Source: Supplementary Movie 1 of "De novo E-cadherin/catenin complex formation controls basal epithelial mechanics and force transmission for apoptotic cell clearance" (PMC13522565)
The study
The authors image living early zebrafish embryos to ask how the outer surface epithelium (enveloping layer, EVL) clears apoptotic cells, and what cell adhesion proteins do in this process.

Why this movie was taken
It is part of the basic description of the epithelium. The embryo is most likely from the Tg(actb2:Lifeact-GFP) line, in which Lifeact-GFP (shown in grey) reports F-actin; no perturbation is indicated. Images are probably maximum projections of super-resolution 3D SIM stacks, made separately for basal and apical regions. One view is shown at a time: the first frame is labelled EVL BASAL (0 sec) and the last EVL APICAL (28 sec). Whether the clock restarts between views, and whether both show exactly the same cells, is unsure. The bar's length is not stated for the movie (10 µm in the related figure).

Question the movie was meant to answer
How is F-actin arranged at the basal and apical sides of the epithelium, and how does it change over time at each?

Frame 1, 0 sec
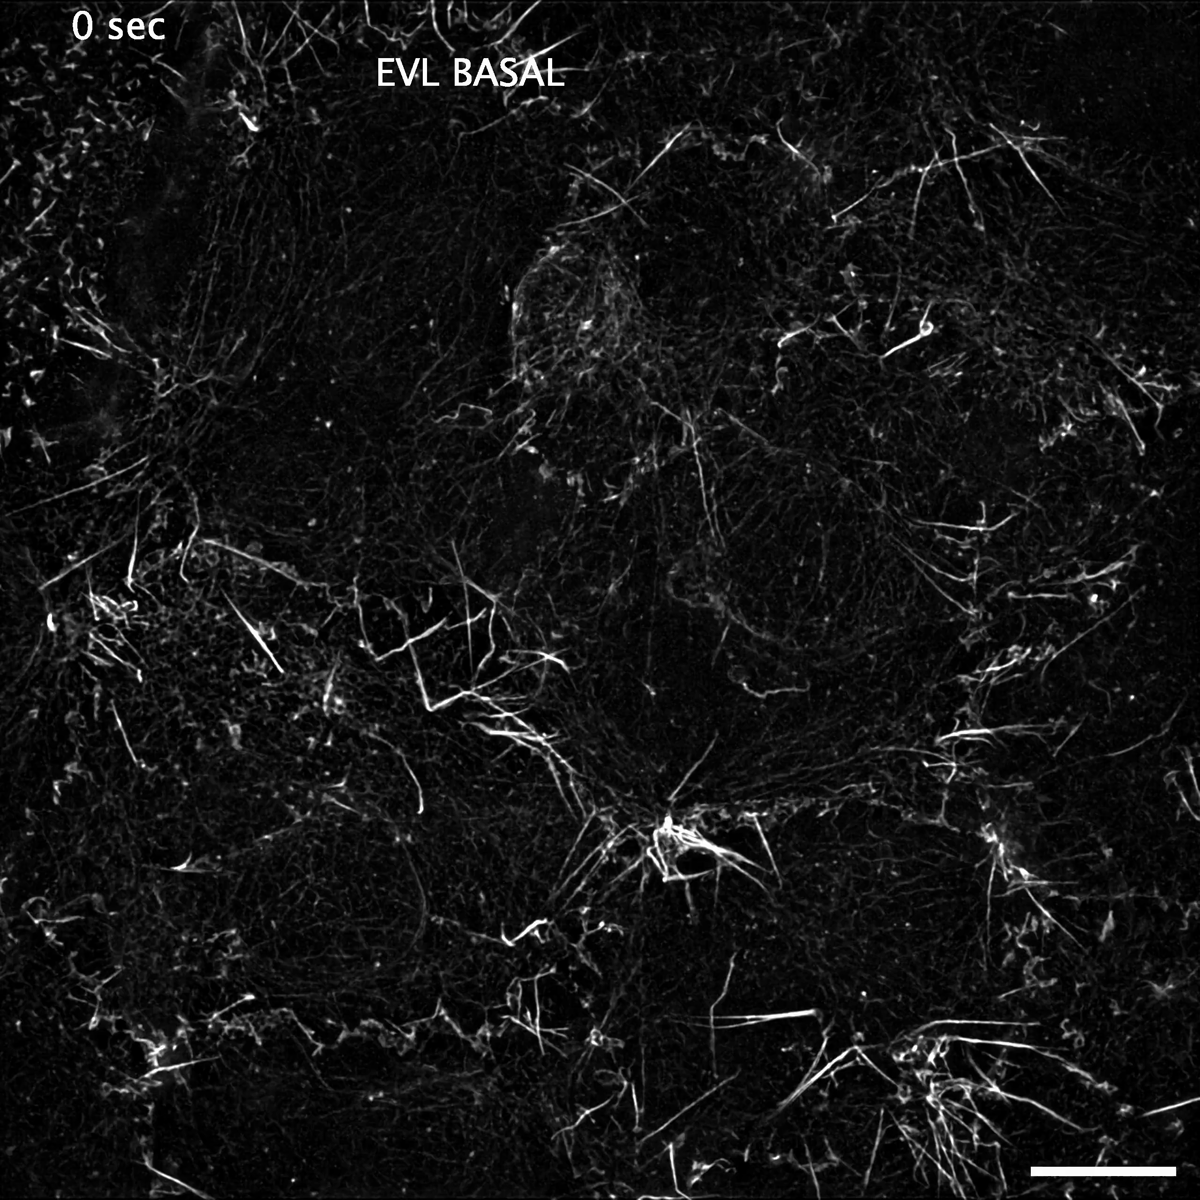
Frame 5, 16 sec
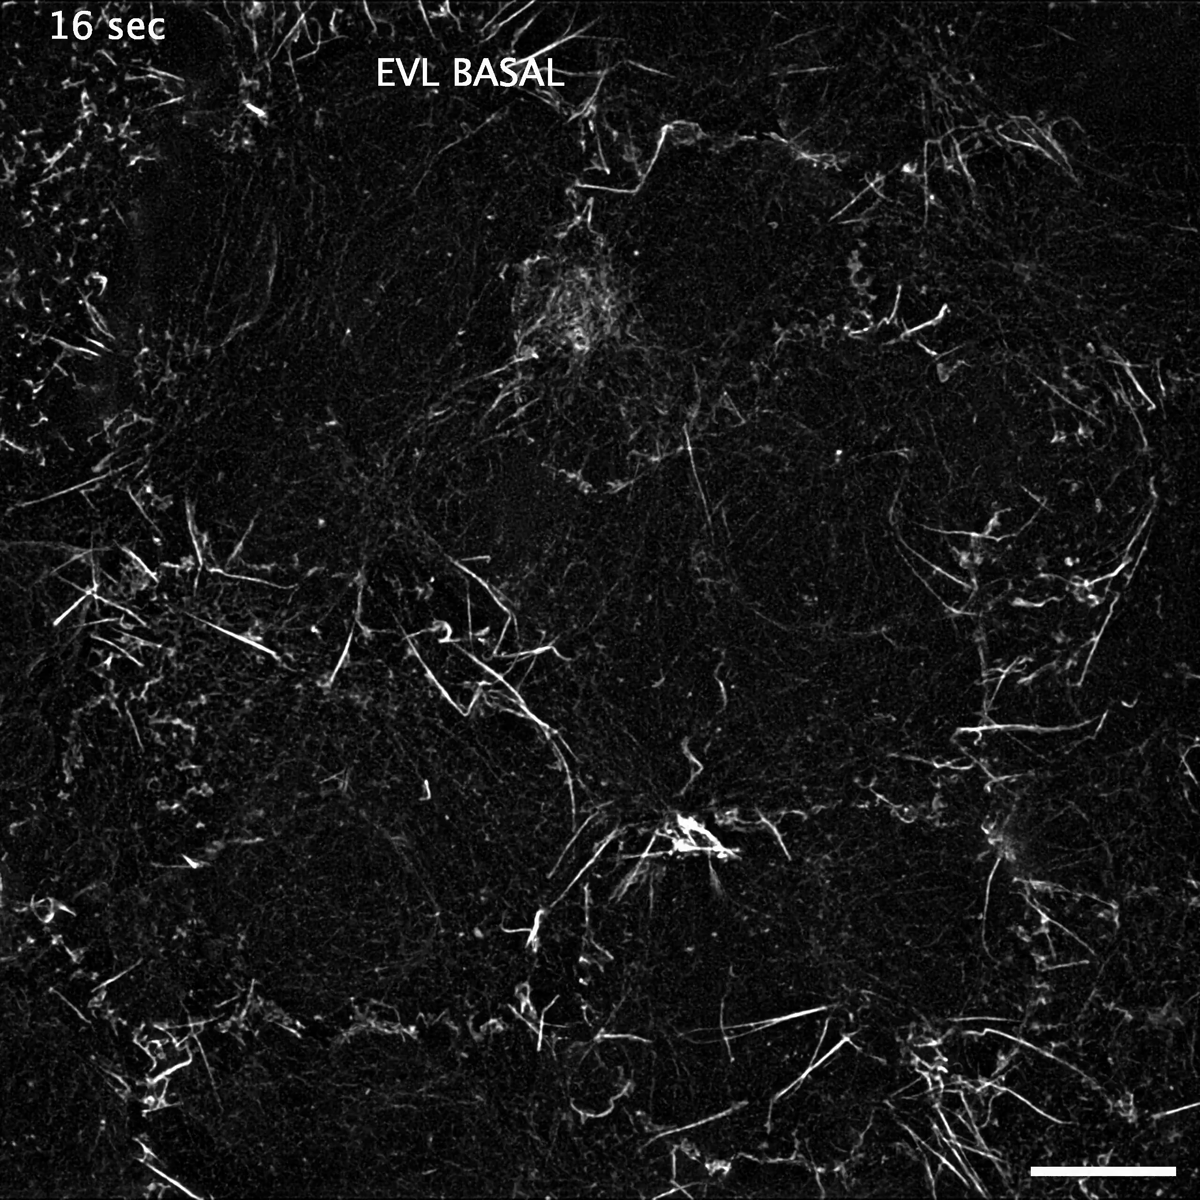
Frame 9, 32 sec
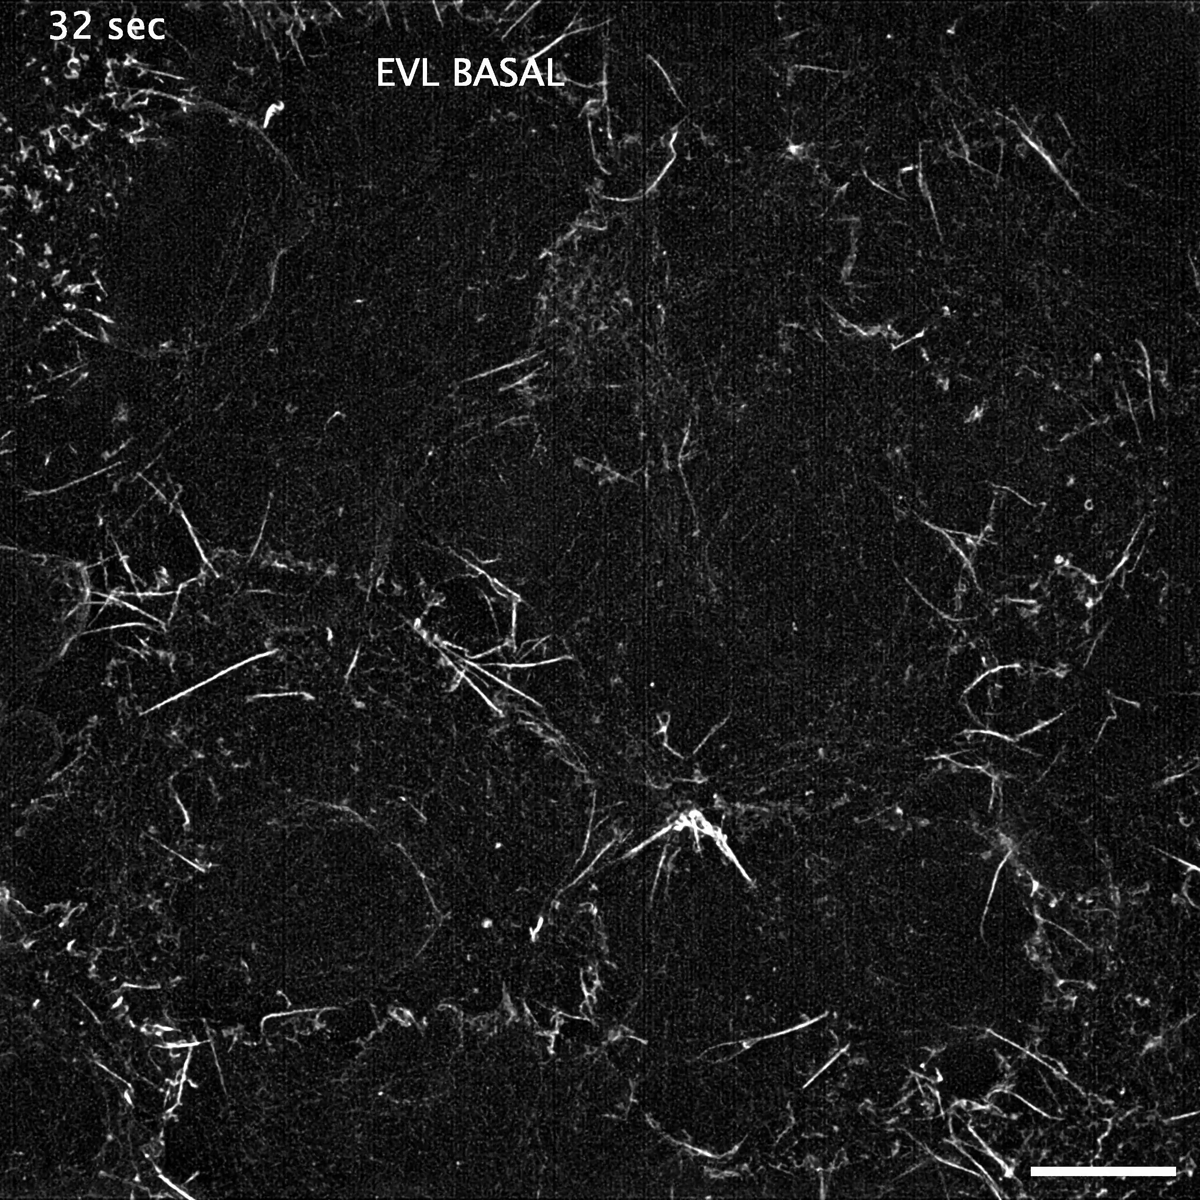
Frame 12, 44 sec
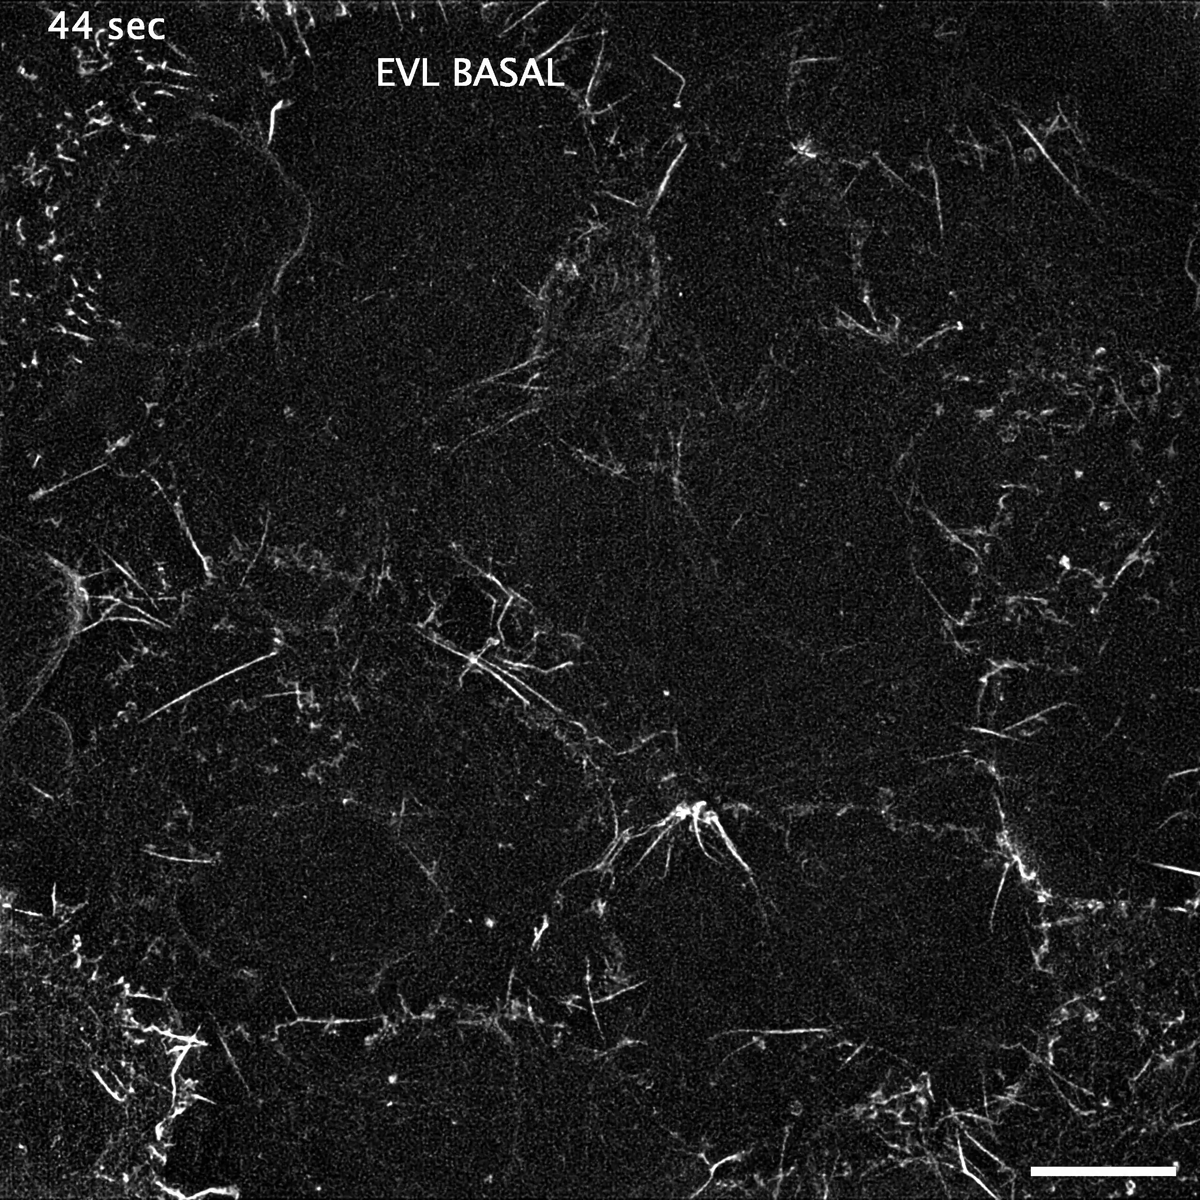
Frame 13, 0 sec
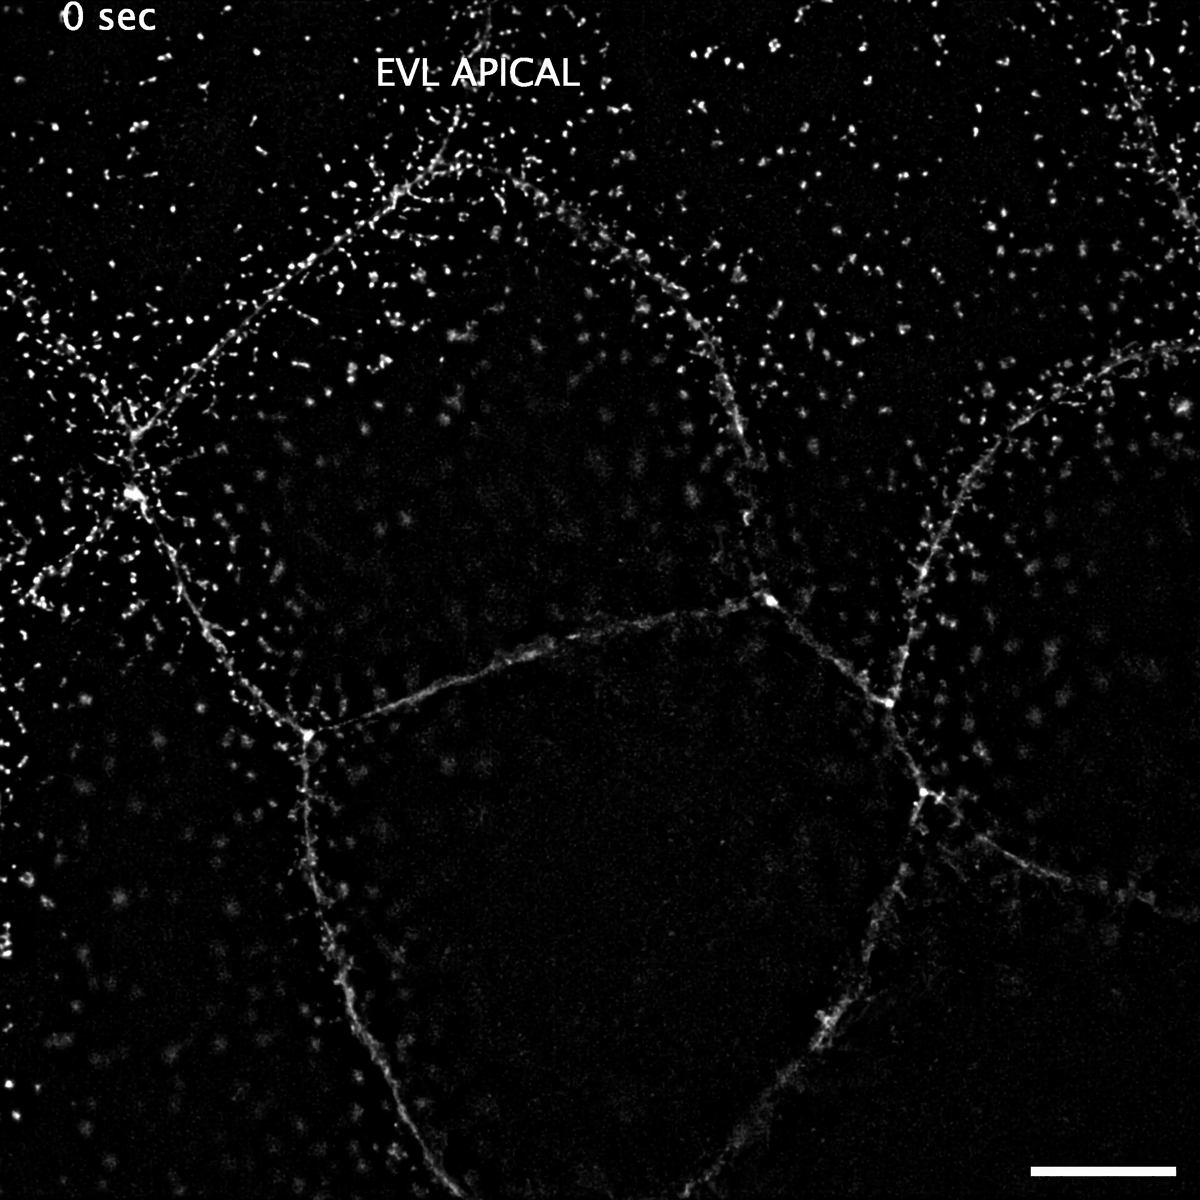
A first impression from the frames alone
The far end of a basal bundle stays fixed for 44 s while the bundles between it and the hub regroup. Frames: a thick bright end keeps nearly the same place in every basal frame. The strands linking it to the hub bend, merge, thin and splay. Inference: this bundle may be held at both ends, as by an adhesion or a grip on a neighbouring cell, which a freely sweeping filopodium would not show. The notes stress only the fixed root. Known: EVL cells extend basal protrusions under EVL neighbours. A gripping tip would matter in a study of adhesion proteins and clearance. The spot could instead be a border structure that bundles merely overlie.

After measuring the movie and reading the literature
Stationary actin spot, linked only part time
At one site in one fish embryo, a bright patch of actin under the outer cell layer stayed within about half a micrometre for 44 seconds, but a strand from the nearby hub was detectably linked to it in about 9 of 12 frames and not at the start, so a bundle held at both ends throughout is not shown.

What cannot be tested comes first: the movie is one F-actin channel, flattened over 4.4 µm. It cannot show which cell owns a strand, whether two structures touch, or whether either bears load. The finding rests on one site in one embryo, and none of three other movies opened resolves such bundles.

What is seen: about 12 µm from the bright basal hub, a dense actin piece stays within a 5 by 14 px box in 12 of 12 frames, shifting 0.6 µm overall, while the hub's brightest point moves about 1.7 µm. Such persistence exceeds chance but is not unique: 16 of 97 bright objects, the hub included, keep a core within 0.28 µm. By eye most of the others are shafts, crossings or clumps.

The piece is not unchanging. It swings by about 45 degrees between 8 and 12 s, loses a side hook and dims by 38-44% in bright area. That dimming is ordinary: 6 of 15 other persistent objects lost more.

The link to the hub is intermittent, though longer than I first thought. A ring test around the fixed spot finds signal on the hub side in about 9 of 12 frames (8-40 s), and no clear link at 0, 4 and 44 s. A separate path test shows the same rise at 8 s, but its nulls overlap. So the piece was present before a detectable link. By eye the linking strand stops short of the hub at 16-28 s. It is straight at 8-32 s and bows later, but the traced start shifts between strands, so I do not lean on that. No jump follows release, yet release is clear in only one frame, the noisiest.

My reading, at about 0.55, is a slow basal actin fragment or another protrusion's tip that strands meet or overlie. A brief true contact (0.25) remains open and fits the alignment. One bundle held at both ends for all 44 s is not supported (0.12): 3 of 12 frames show no link. A mechanical grip is untested, not disproved.

The authors use this movie for highly dynamic basal protrusions and block-averaged flow. Fig. 1B could not be opened. Their adhesive-anchor discussion concerns phagocytic targets. The nearest paper opened, PMC2700972, already reports that these basal protrusions contact and usually attach to neighbouring epithelial cells, in fixed embryos. What is left is a seconds-scale look at one spot: of low interest until depth, membrane and adhesion markers, and strand cutting, are added.

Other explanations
(1) Transient real contact of a protrusion with an adhesion or actin patch on a neighbour, about 0.25: for, alignment and 9 of 12 linked frames; against, turn at 8-12 s not clearly towards the strand; no marker. (2) One bundle held at both ends throughout (reader's reading), about 0.12: for, place and a straight strand at 8-32 s; against, no detectable link in 3 of 12 frames, strand by eye not rooted in the hub at 16-28 s, bowed late while the hub is further away (weak, since the path start changes). No recoil test exists. (3) Cell-border node, about 0.06: the beaded border runs at x about 590, 50-60 px away, not through the spot. (4) Fixed-pattern, repeated-frame or display artefact, about 0.02: frames differ and the object changes shape; contrast appears rescaled per frame (median 12 to 22).

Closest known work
Nearest: PMC2700972 (passages opened): EVL basal protrusions are in tight contact with the basal side of neighbouring EVL cells, 'to which the protrusions usually attach' (phalloidin, TEM; EpCAM needed). Same tissue and expected attachment; differs in being fixed. New here is only a seconds-scale view of one stationary spot. PMC8960877 (passages opened): filopodia buckle and sweep with a trapped tip; cultured cells. PMC6689027 (passages opened): filopodia tips adhere to fibronectin and sustain pulling; HeLa, with force data. Not opened, abstract only: PMC8456781, PMC6345628.

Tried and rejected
Global phase correlation: unstable. Block correlation: inconsistent shifts. Peak persistence: 0 of 117, missed the spot itself, so failed its positive control; replaced by mask overlap. Threshold-connectivity link: 22-38 against null maxima 18-26, too close. Minimum-cost path: nulls overlap; replaced by the ring test, which lengthened the linked period and weakened my first account. Slack from sinuosity: start point changes, kept only as weak evidence. Dimming as a special property: dropped, since 6 of 15 other persistent objects dimmed more.

